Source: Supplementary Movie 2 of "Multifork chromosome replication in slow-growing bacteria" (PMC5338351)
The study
The authors follow single cells of the slow-growing bacterium Mycobacterium smegmatis by time-lapse fluorescence microscopy, using fluorescent replisome proteins expressed from their native loci, to study the timing of chromosome replication over the cell cycle. Mycobacteria grow from their poles and often divide asymmetrically.

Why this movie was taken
It is one of two movies cited together for following replisome foci in live reporter cells. Green/cyan spots are the fluorescent replisome marker, either the DNA polymerase III alpha subunit fused to EYFP or the sliding clamp DnaN fused to a fluorescent protein; the text does not say which, and alpha-EYFP is more likely from the order of mention. A focus appearing or disappearing is taken as replisome assembly or disassembly. The blue image showing cell outlines is probably transmitted light. Cells grow in a CellASIC microfluidic plate; medium and temperature are not given for this movie. Single panel, 46 frames, printed clock 0 to 450 min (about 10 min per frame). Scale bar 5 µm.

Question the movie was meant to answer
When and where do replisome foci appear and disappear in individual cells as they grow and divide, and how are successive replication rounds timed relative to each other?

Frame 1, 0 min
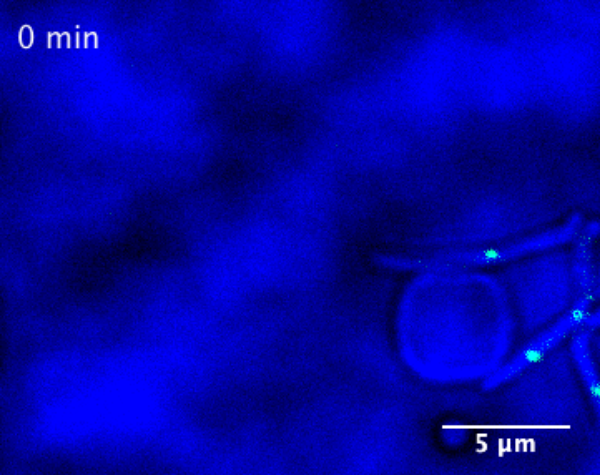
These rods are *Mycobacterium smegmatis* cells, each copying a single circular chromosome. Two replication forks leave the origin in opposite directions and meet at the terminus. At the forks, DNA polymerase III copies DNA while the DnaN clamp tethers it to the template. The tagged subunit, probably alpha-EYFP, concentrates where replisomes assemble and disperses when they come apart, so a focus marks a cell in the replication (C) period. The two sister replisomes often lie too close together to resolve, so one spot can represent both forks. Because mycobacteria elongate at their poles and often divide asymmetrically, sisters may begin life at different sizes. The experiment asks how initiation and termination fit around growth and division, and whether a new round can start before division.

Several cells are already replicating. The long upper rod, about 8 µm if it is one cell, holds one compact focus near its middle, and the lower rod has a bright focus around mid-length. Another focus lies where that rod meets its neighbours, so its owner is uncertain. The upright neighbour shows mostly scattered signal, perhaps unassembled protein in a cell between rounds. The population therefore looks unsynchronised. One frame cannot tell how far each round has progressed. The large round object is probably a chamber support, not a cell.

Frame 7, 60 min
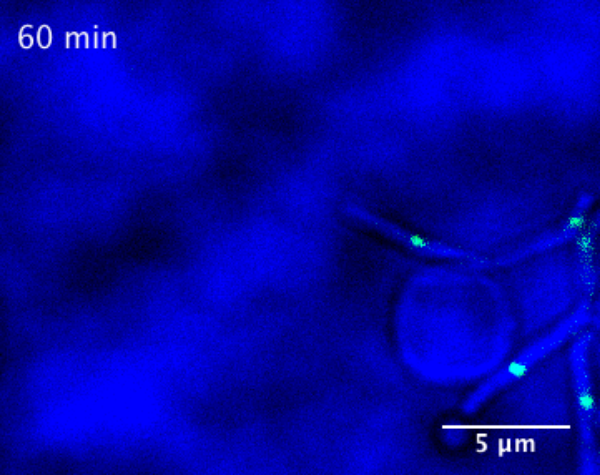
The long upper rod finishes one replication round, starts two more, then probably separates into daughters. Its mid-cell focus persists through 20 min and is gone at 30 min, leaving scattered signal, as expected if the forks met at the terminus and the replisomes came apart. By 40 min a focus sits in each half, suggesting that both sister chromosomes initiated nearly together after a gap of under 20 min. Between 50 and 60 min the rod kinks sharply between these foci. In *M. smegmatis*, such a sudden bend usually marks V-snapping, when the outer wall breaks at the septum. Initiation therefore preceded visible separation, although an unseen septum may already have divided the cytoplasm.

The lower rod keeps its bright focus throughout, so it is still replicating, and its free pole advances about 1 µm, through growth, pushing or both. The upright neighbour gains a focus by 30 min that looks diffuse again by 60 min, too briefly to call a completed round.

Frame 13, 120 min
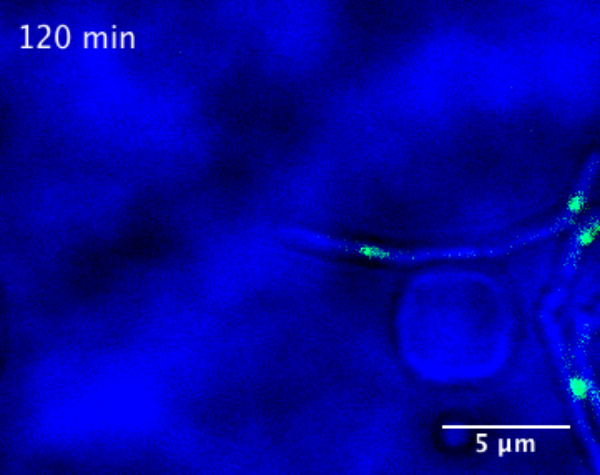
The lower rod is still copying its chromosome after 120 min of observation, a minimum for its C period because its start was not seen. It swings beside its neighbour between 70 and 80 min, too fast for growth, so stored stress was probably released. Its bright focus reappears at a similar place, supporting its identity. The adjoining upright cell regains a compact focus by 80 min near the site it held at 30–50 min; it blurs at 100 but is clear at 110 and 120, so one continuing round that dimmed is likelier than a fresh start. The focus in the rod alongside blurs at 110 min, where overlap and the field edge leave its fate uncertain.

In the upper pair, both rounds continue. The outer arm lengthens from about 5.7 to 8 µm, while the focus in it moves with the elongating cell and stretches along the axis from 100 min, perhaps as sister replisomes separate. The opposite end of the rod grows about 1.7 µm past the upright neighbours, so each half has one growing pole. The kink opens into a gentle bend, but the bend stays at the same place and a notch shows there by 120 min. *M. smegmatis* daughters can also separate while staying aligned (PMC4999543), so separation at 50–60 min remains the better reading.

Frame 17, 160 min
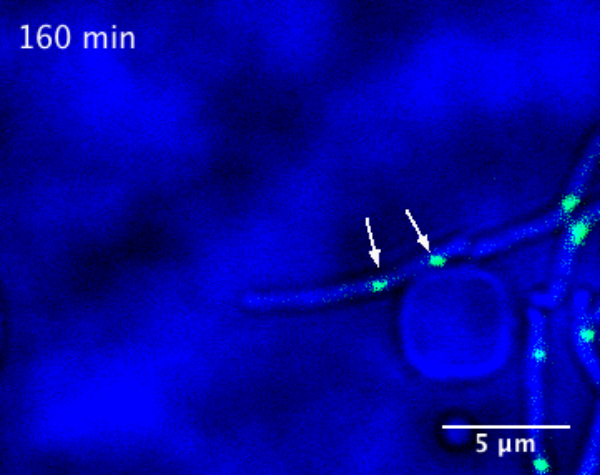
The lower rod finishes one replication round and quickly starts two more. Its bright focus lasts through 140 min, disperses by 150, and by 160 two foci sit about 4 µm apart. Its C period therefore exceeds 140 min, and both sister chromosomes probably initiate within 20 min of termination, repeating the upper rod's earlier pattern. The rod alongside also holds a compact focus from 130 min.

The upper pair is now visibly two cells: by 150 min the outer cell swings and a break with offset ends opens beside the support, where the 50–60 min kink formed. That kink was therefore probably the division itself, only 10–20 min after both halves initiated, and the swing merely exposes it. The outer cell, now about 9 µm long, keeps elongating toward its free pole and suddenly gains a second focus (arrows) about 2 µm from the first, nearer the new pole, where a faint patch had gathered at 140 min. The stretched focus had become compact again, weakening my splitting idea. An overlapping new round is plausible, but abrupt replisome separation, or a focus swinging into the focal plane, could look the same.

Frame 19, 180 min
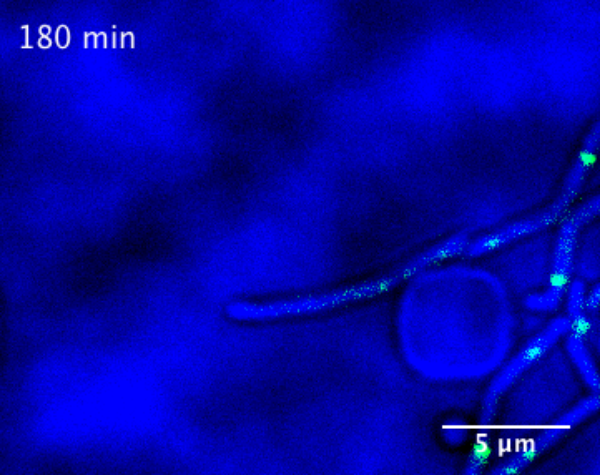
The outer daughter of the upper pair may be finishing its round. Both arrowed foci persist at 170 min, the one nearer the new pole brighter, yet by 180 min both have given way to scattered polymerase, with only weak spots left at the two sites. If this is termination, the round that began at 30–40 min lasted about 130–150 min, close to the 149 ± 9 min measured in an alpha-EYFP strain (PMC6761567), and the arrowed pair, 2.2 then 2.9 µm apart, would be separating sister replisomes. An overlapping round near the new pole that has only dimmed, or defocus, could also fit, although the cell outline stays sharp. The free pole advances roughly 0.7 µm, so elongation continues.

Its inner sister changes rounds. This rod runs on past the upright neighbours, and its own mid-cell focus, present since 40 min, splits at 170 min into two about 0.7 µm apart and is gone by 180. A faint focus near its new pole and a bright one in its growing-pole half now lie about 5 µm apart, so two sister chromosomes probably initiated together after a round of about 130–140 min. The focus of the crossing upright cell moves about 2 µm along it. The lower rod keeps both foci, supporting its two new rounds, as it bends between them; bending alone does not establish division.

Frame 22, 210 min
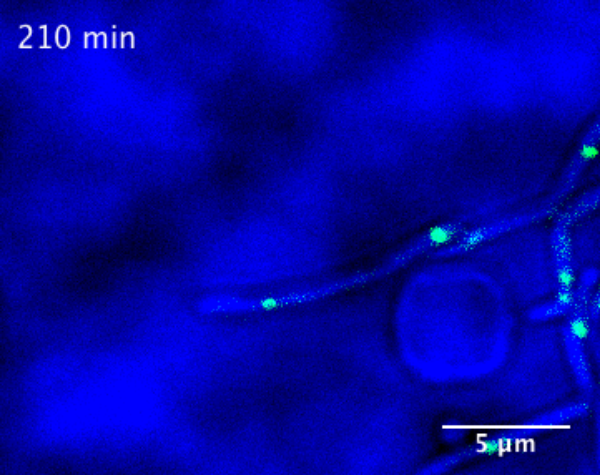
The outer daughter now carries one replication round in each future half. At 190 min polymerase has gathered again near its new pole while a weak mid-cell focus remains; by 200 min the mid-cell focus is gone and bright replisomes sit near the new pole and near the growing pole, about 7 µm apart, far wider than the arrowed pair. They probably mark two segregated chromosomes. The simplest reading is that the old round ended by 200 min and both new ones began at 190–200, with no division visible between them. However, the near-pole focus lies on the same track as the arrowed one, which had drifted from about 1.8 to 0.6 µm from the new pole. It may instead be a round begun at 150 min that dimmed only at 180, overlapping the old one. The free pole advances about another 1 µm.

The inner sister keeps both foci that appeared at 180 min, supporting its paired initiation; the one near its new pole merely loosens at 210. Its end now slides alongside its sister's, supporting separation.

In the upright cell with the bent tip, one focus stretches at 190 min and resolves into two by 200, about 0.7 µm apart. This looks like sister replisomes of one round separating, though crossing cells make it less certain. The lower rod keeps both foci at 190 min, then leaves its place by 200, probably by being displaced, so the end of its rounds cannot be timed.

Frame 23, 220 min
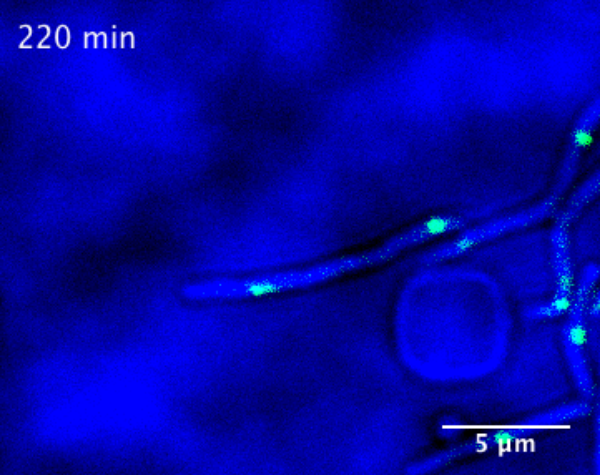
The outer daughter keeps copying both chromosomes while it elongates. Its two replisomes persist about 7.4 µm apart, and its free pole advances roughly another 0.6 µm. The sustained foci support two separate rounds. The focus nearer the growing pole now stretches along the axis, perhaps as its sister replisomes move slightly apart; one frame cannot exclude motion during exposure.

The inner sister also continues both of its rounds: the weak focus near its new pole tightens again, and its bright partner in the growing-pole half persists, more than 6 µm away. The sisters' new-pole ends now lie side by side with a visible gap, strengthening the case for completed division.

In the upright cell, the two close foci become one bright spot with a faint tail near the bent tip. Sister replisomes of one round could come back together like this, since their spacing can fluctuate, though one dispersing or leaving focus would look similar. The neighbouring upright focus persists.

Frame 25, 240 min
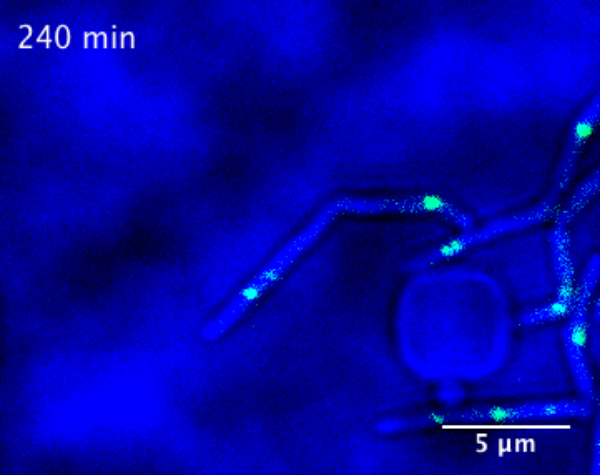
The outer daughter is probably dividing. Between 230 and 240 min it bends sharply between its two replicating chromosomes, leaving arms of about 7 µm on the growing-pole side and 5 µm on the new-pole side. Growth cannot make such a bend in 10 min; sudden outer-wall rupture at a septum (V-snapping) could, and unequal arms suit asymmetric mycobacterial division. The cell has roughly doubled from about 6 µm at the 60 min kink, a 180 min interval that fits one full cycle. If it is division, the growing-pole round started about 40 min before visible separation, and the other at least as early.

The replisome focus toward the growing pole resolves into two, about 0.8 then 1.1 µm apart, supporting sister replisomes moving apart within one round. The inner sister's focus near its new pole brightens and becomes two-lobed, 60 min after it first appeared, and its partner in the growing-pole half persists.

In the lower rod swinging back beside the support, the bright replisome persists and two weaker foci flank it at 240 min. These could be new initiations or replisomes entering focus; they need to persist, and this rod's identity is uncertain.

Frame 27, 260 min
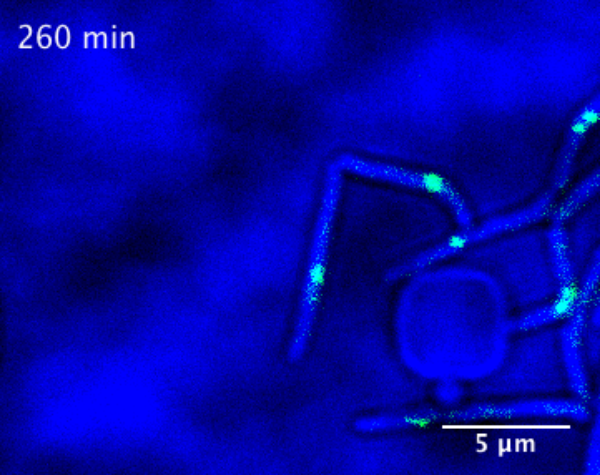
The outer daughter's bend now looks like real division. It tightens from about 130° to 90°, as if the daughters were pivoting on a remaining wall hinge; *M. smegmatis* daughters are known to snap apart in this hinged V shape (PMC4999543). Both keep replicating; on the growing-pole side the two separated replisomes draw back into one main focus with a diffuse tail, so sister-replisome spacing probably fluctuates within one round. That arm lengthens by about 0.6 µm.

The inner sister continues both rounds. The focus near its new pole becomes compact, while the one in its growing-pole half resolves into two about 0.6 µm apart, probably sister replisomes.

The lower rod's central replisome fades by 250 min, probably as its round ends. The flanking focus nearer its free pole persists, while the other fades by 260 min. The three foci at 240 min could thus mean new initiation before the old round ended, but only one flank supports this, and defocus remains possible.

The upright neighbour's focus also disperses by 260 min, suggesting termination, though crossing cells obscure it.

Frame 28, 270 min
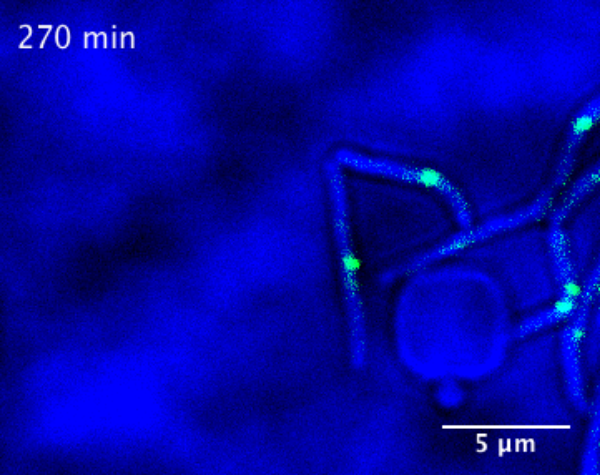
The outer daughter's two halves keep pivoting about their junction, the angle closing from roughly 90° to 70°. That steady tightening favours daughters hinged on remaining wall over passive bending. Both stay in C period at least 70 min after initiation; on the growing-pole side the replisome lies near mid-arm, about 0.5 µm closer to the junction than before, still with a diffuse tail.

The inner sister's compact focus near its new pole loosens into a faint streak at the same place, about 90 min after it appeared. That is early for the C periods seen here, so brief defocus or moving forks is likelier than termination. The pair in its growing-pole half merges again, another sign that sister replisomes part and rejoin within one round, as reported for this species (PMC6761567).

Beside the support, the elongated spot resolves into two foci about 0.8 µm apart, either sister replisomes or neighbours in crossing cells. The lower upright cell's focus, lost at 260 min, is back at the same place, so that loss was probably not termination. The lower rod has left its place, so its remaining round cannot be timed.

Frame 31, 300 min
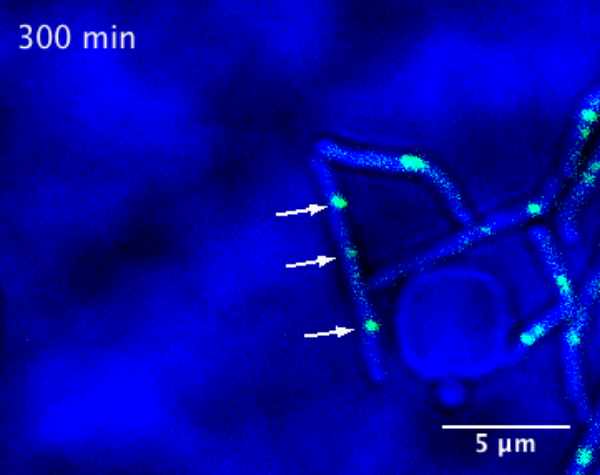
The growing-pole daughter now appears to start two new replication rounds before its old one ends. Its mid-arm focus splits at 280 min into two about 0.8 µm apart, probably sister replisomes. By 290 min one weak focus remains between two new ones about 5 µm apart (arrows); by 300 min the outer foci are brighter and the central one faint. The two copied origins have probably moved apart and fired while the old forks approach the terminus. That puts initiations about 90–100 min apart, shorter than the C periods estimated here, so overlap is expected. Drifting old replisomes would not alone explain three foci.

The new-pole daughter, in its round for at least as long, keeps one focus, which lengthens along the axis. It is about 6.7 µm long against 9 µm, so the larger sister reinitiates first.

The inner sister divides: between 280 and 300 min its rod parts where the cells cross, leaving two separate tips, so its growing-pole half is now another cell. I keep calling the half beside the support the inner sister. It gains a persistent focus farther from its new pole at 280 min while its faint one remains, either a new initiation or separated replisomes.

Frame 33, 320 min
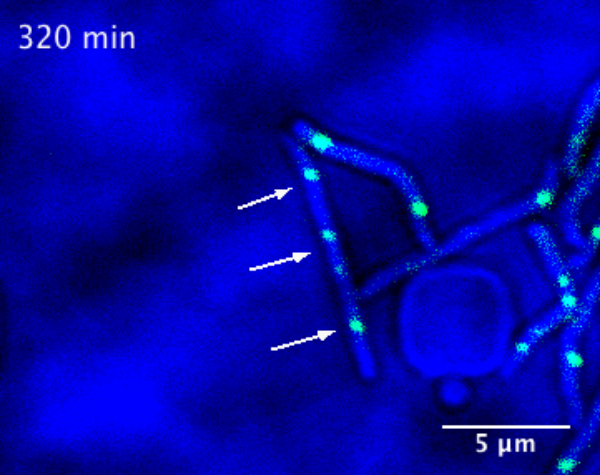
The new-pole daughter finishes one replication round and starts two more, without the overlap seen in its sister. Its lengthened focus gives way at 310 min to polymerase scattered along the cell with a weak patch at the old site, as expected when replisomes come apart. By 320 min, bright replisomes sit about 5 µm apart, one close to the junction, probably on two segregated sister chromosomes. The round lasted roughly 110–120 min if it began at 190–200 min, or about 160 min if the focus arrowed at 150 was its start; the gap was under 20 min.

The larger growing-pole daughter still carries its central old replisome, now with a faint companion about 1.4 µm away, probably its sister replisome. The new outer foci persist (arrows) and separate from about 5 to 6 µm. Three sites lasting 30 min strengthen the case for overlapping rounds. Thus these sisters reinitiated 20–30 min apart, one before termination and one after.

The inner sister loses its faint focus by 320 min but keeps the newer one, and in its growing-pole daughter the replisome likewise disperses along the cell. Both rounds begun together by 180 min thus probably end after about 130–140 min, the inner sister's overlapping a newer one.

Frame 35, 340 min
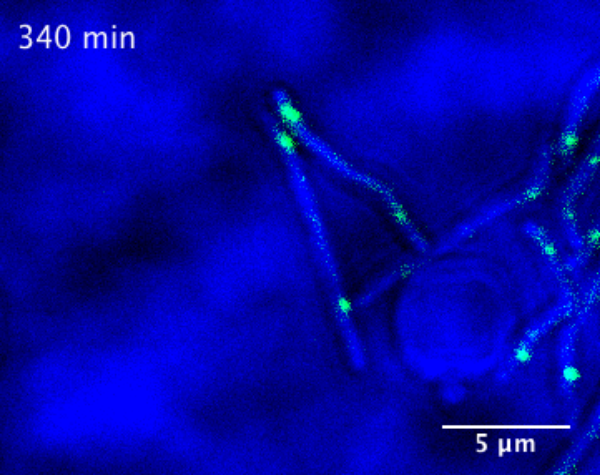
The growing-pole daughter probably finishes its old replication round while the two newer rounds continue. Its central replisome is still present at 330 min (middle arrow), and by 340 min only scattered polymerase remains there, whereas the outer foci stay bright and move to nearly 7 µm apart. The old round would then have lasted about 130–150 min, overlapping the new ones by roughly 40–50 min. Termination thus seems not to be required before reinitiation. Focus shifts at 340 min, so a weak central replisome could be missed.

The new-pole daughter keeps both replisomes through 330 min, supporting two initiations; the focus away from the junction then blurs, too soon for termination and more likely defocus. The daughters fold further together, from about 50° to under 30°, their ends now side by side, as if their remaining wall link were yielding.

The inner sister gains a weak focus at 330 min about 6 µm from its brighter one and 2.5 µm from its new pole. The focus lost at 320 lay about 5 µm from that pole, so this is probably a new initiation rather than the old replisome returning; it is diffuse at 340, where focus is poor. The inner sister's growing-pole daughter also gains a compact focus at 330 min.

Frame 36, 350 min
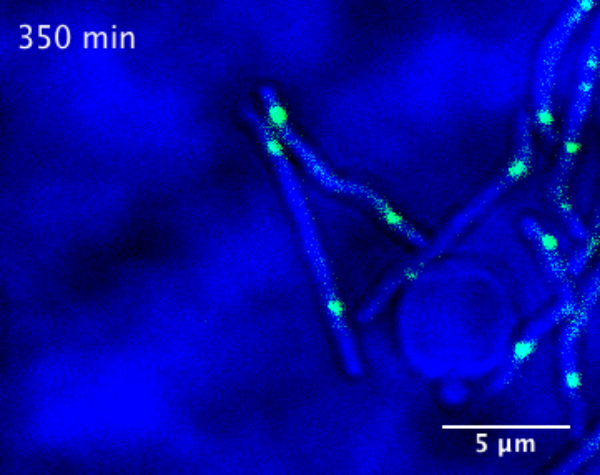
Both daughters are probably still replicating two chromosomes each, and the old round in the growing-pole daughter does appear to have ended. Only sparse, scattered polymerase remains between its two bright foci, in a cell now sharp enough that a central replisome should show; this strengthens the termination reading at 330–340 min. The outer foci hold at nearly 7 µm apart. In the new-pole daughter, the focus away from the junction becomes compact again at the same place, about 6 µm from its partner, supporting brief defocus rather than an ended round. The daughters' ends now splay past each other as two distinct tips, suggesting that the wall link is nearly or fully broken.

The inner sister keeps its weak focus near the new pole for a third frame, nearly 6 µm from the brighter one. It is probably a second chromosome initiating around 330 min, some 50 min after the first, since it sits closer to the new pole than the old replisome did.

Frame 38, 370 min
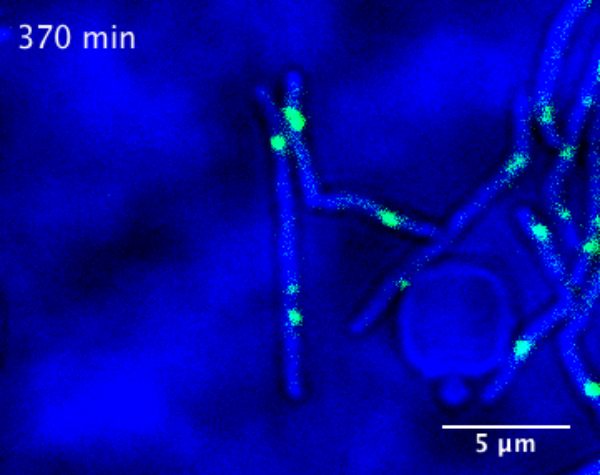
The new-pole daughter is probably starting to divide while both its chromosomes replicate. Its gentle mid-cell curve, about 150°, sharpens to about 115° by 360 min and 105° by 370, at a point between its two replisomes, leaving arms of roughly 5 µm each. A sharp local hinge forming this fast fits outer-wall rupture at a septum (V-snapping), about 40–50 min after its initiations and close to the interval seen in its mother. However, its far end presses against the inner sister, so buckling as it grows is possible; the hinge must persist.

The larger growing-pole daughter reinitiated earlier but shows no such hinge. It lengthens from about 11 to 12 µm, and its replisome toward the growing pole gains a weaker companion about 1.1 µm away, probably sister replisomes parting about 80 min into the round. No central focus returns, supporting termination of its old round.

The inner sister's weak focus persists, supporting an initiation around 330 min; its brighter focus loosens.

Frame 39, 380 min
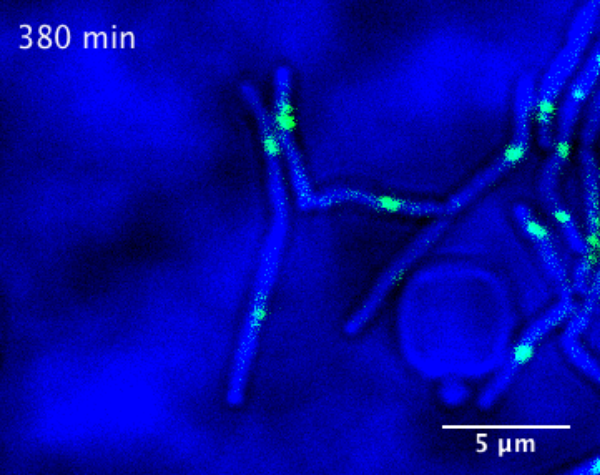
The new-pole daughter is now more convincingly dividing. Its hinge persists for a third frame and sharpens from about 105° to roughly 90°, still as a local corner between two replisomes that remain assembled. That fits daughters pivoting on remaining wall, though its far end still meets the inner sister, so compression may help it fold.

The growing-pole daughter, almost straight at 370 min, now bends to about 155° between its two replisomes, leaving arms of roughly 7 and 5.5 µm. The bend is gentle, and the neighbour's push could cause it, as could early septal yielding; it must tighten or persist to count as division. Its replisome toward the growing pole is a single focus again, about 90 min into the round, consistent with sister replisomes drawing back together.

The inner sister's weak focus turns diffuse while its brighter one becomes compact. Flicker in one frame marks neither termination nor initiation, and about 50 min would be far too short for the weak focus's round.

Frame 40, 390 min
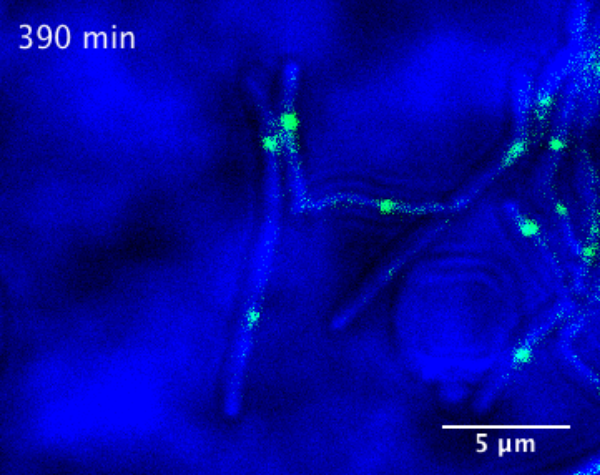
The new-pole daughter still looks like a dividing cell with two replicating chromosomes. Its hinge lasts a fourth frame at roughly a right angle, and a compact replisome remains in each arm, about 70 min after initiation. The fold does not clearly tighten, so pivoting has slowed or the neighbours now hold it.

The growing-pole daughter gives no further sign of dividing. Its bend stays gentle and, if anything, eases to about 160°, which favours bending under its neighbour's push over early septal yielding. Both replisomes persist nearly 7 µm apart about 100 min into their rounds, and the free pole advances about 0.4 µm.

The inner sister's weak focus shrinks to a few scattered spots and its brighter one loosens again. The weak round could be ending, but this plane is defocused, so loss of signal here is poor evidence of disassembly. The two cells beside the support keep their bright replisomes and so remain in C period.

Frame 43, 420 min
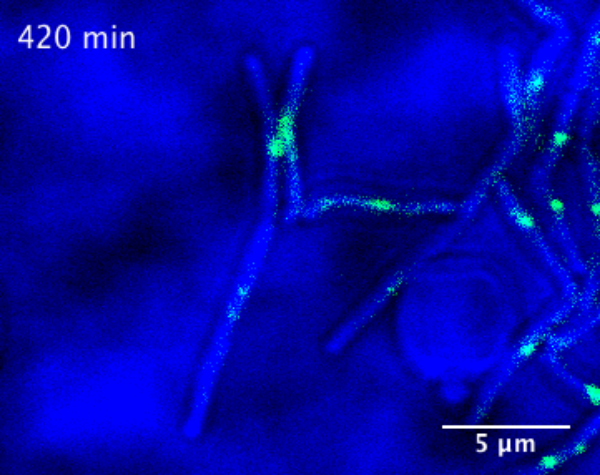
The new-pole daughter has probably finished separating into two cells: from 400 min the arms meeting at the corner show two distinct ends, so septation now explains the hinge better than buckling. One replisome focus persists in each arm through 410 min, then both loosen into streaks at 420 min. At about 100 min after initiation, this could be forks nearing the terminus or sister replisomes separating, but neither round has clearly ended. A faint polymerase patch near the corner in the side arm is too new to call initiation.

The growing-pole daughter keeps elongating past 14 µm, still without a convincing division hinge. Its replisome toward the growing pole gains a companion about 0.9 µm away at 400 min. By 420 min two weak spots remain, consistent with sister replisomes late in a round of about 130 min, while the other focus stays bright.

The inner sister's brighter focus, compact at 410 min, disperses along the cell at 420 min although outlines are sharp. It first appeared at 280 min, so termination after about 130–140 min is likely and matches the other rounds here, though crossing cells leave some doubt.

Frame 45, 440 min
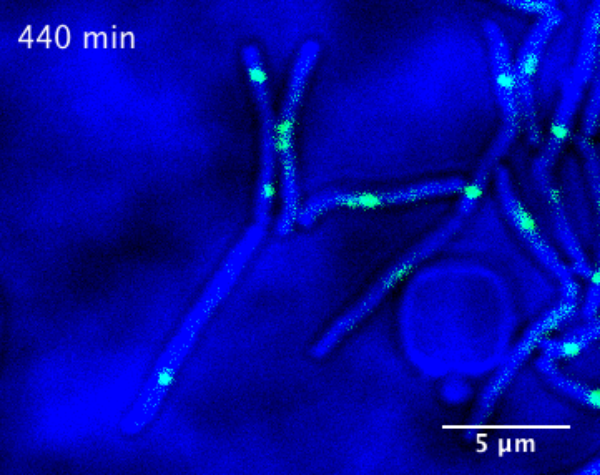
The growing-pole daughter is probably ending both replication rounds and already starting new ones, about 130–150 min after the last initiations. On its new-pole side, the long-lived replisome is gone by 430 min, though crossing cells obscure it, and by 440 two compact foci stand about 4.6 µm apart, as expected if segregated sister chromosomes initiated together. Toward the growing pole, a focus assembles about 2 µm from the tip at 430 while two weak old spots remain; by 440 those have dispersed, suggesting brief overlap. Between these halves the cell bends to about 145° by 430 and holds there, leaving arms of roughly 7 and 9 µm. This could be delayed V-snapping, but the bend must tighten.

The new-pole daughter's two halves now show a clear gap, confirming separation. Each keeps a replisome at about 120 min, so their streaks at 420 were not termination.

The inner sister probably starts two rounds: by 430 min compact foci sit about 4.5 µm apart on either side of the one dispersed at 420, supporting termination there, although the nearer lies where cells touch. Its weaker focus toward the free end is still present.

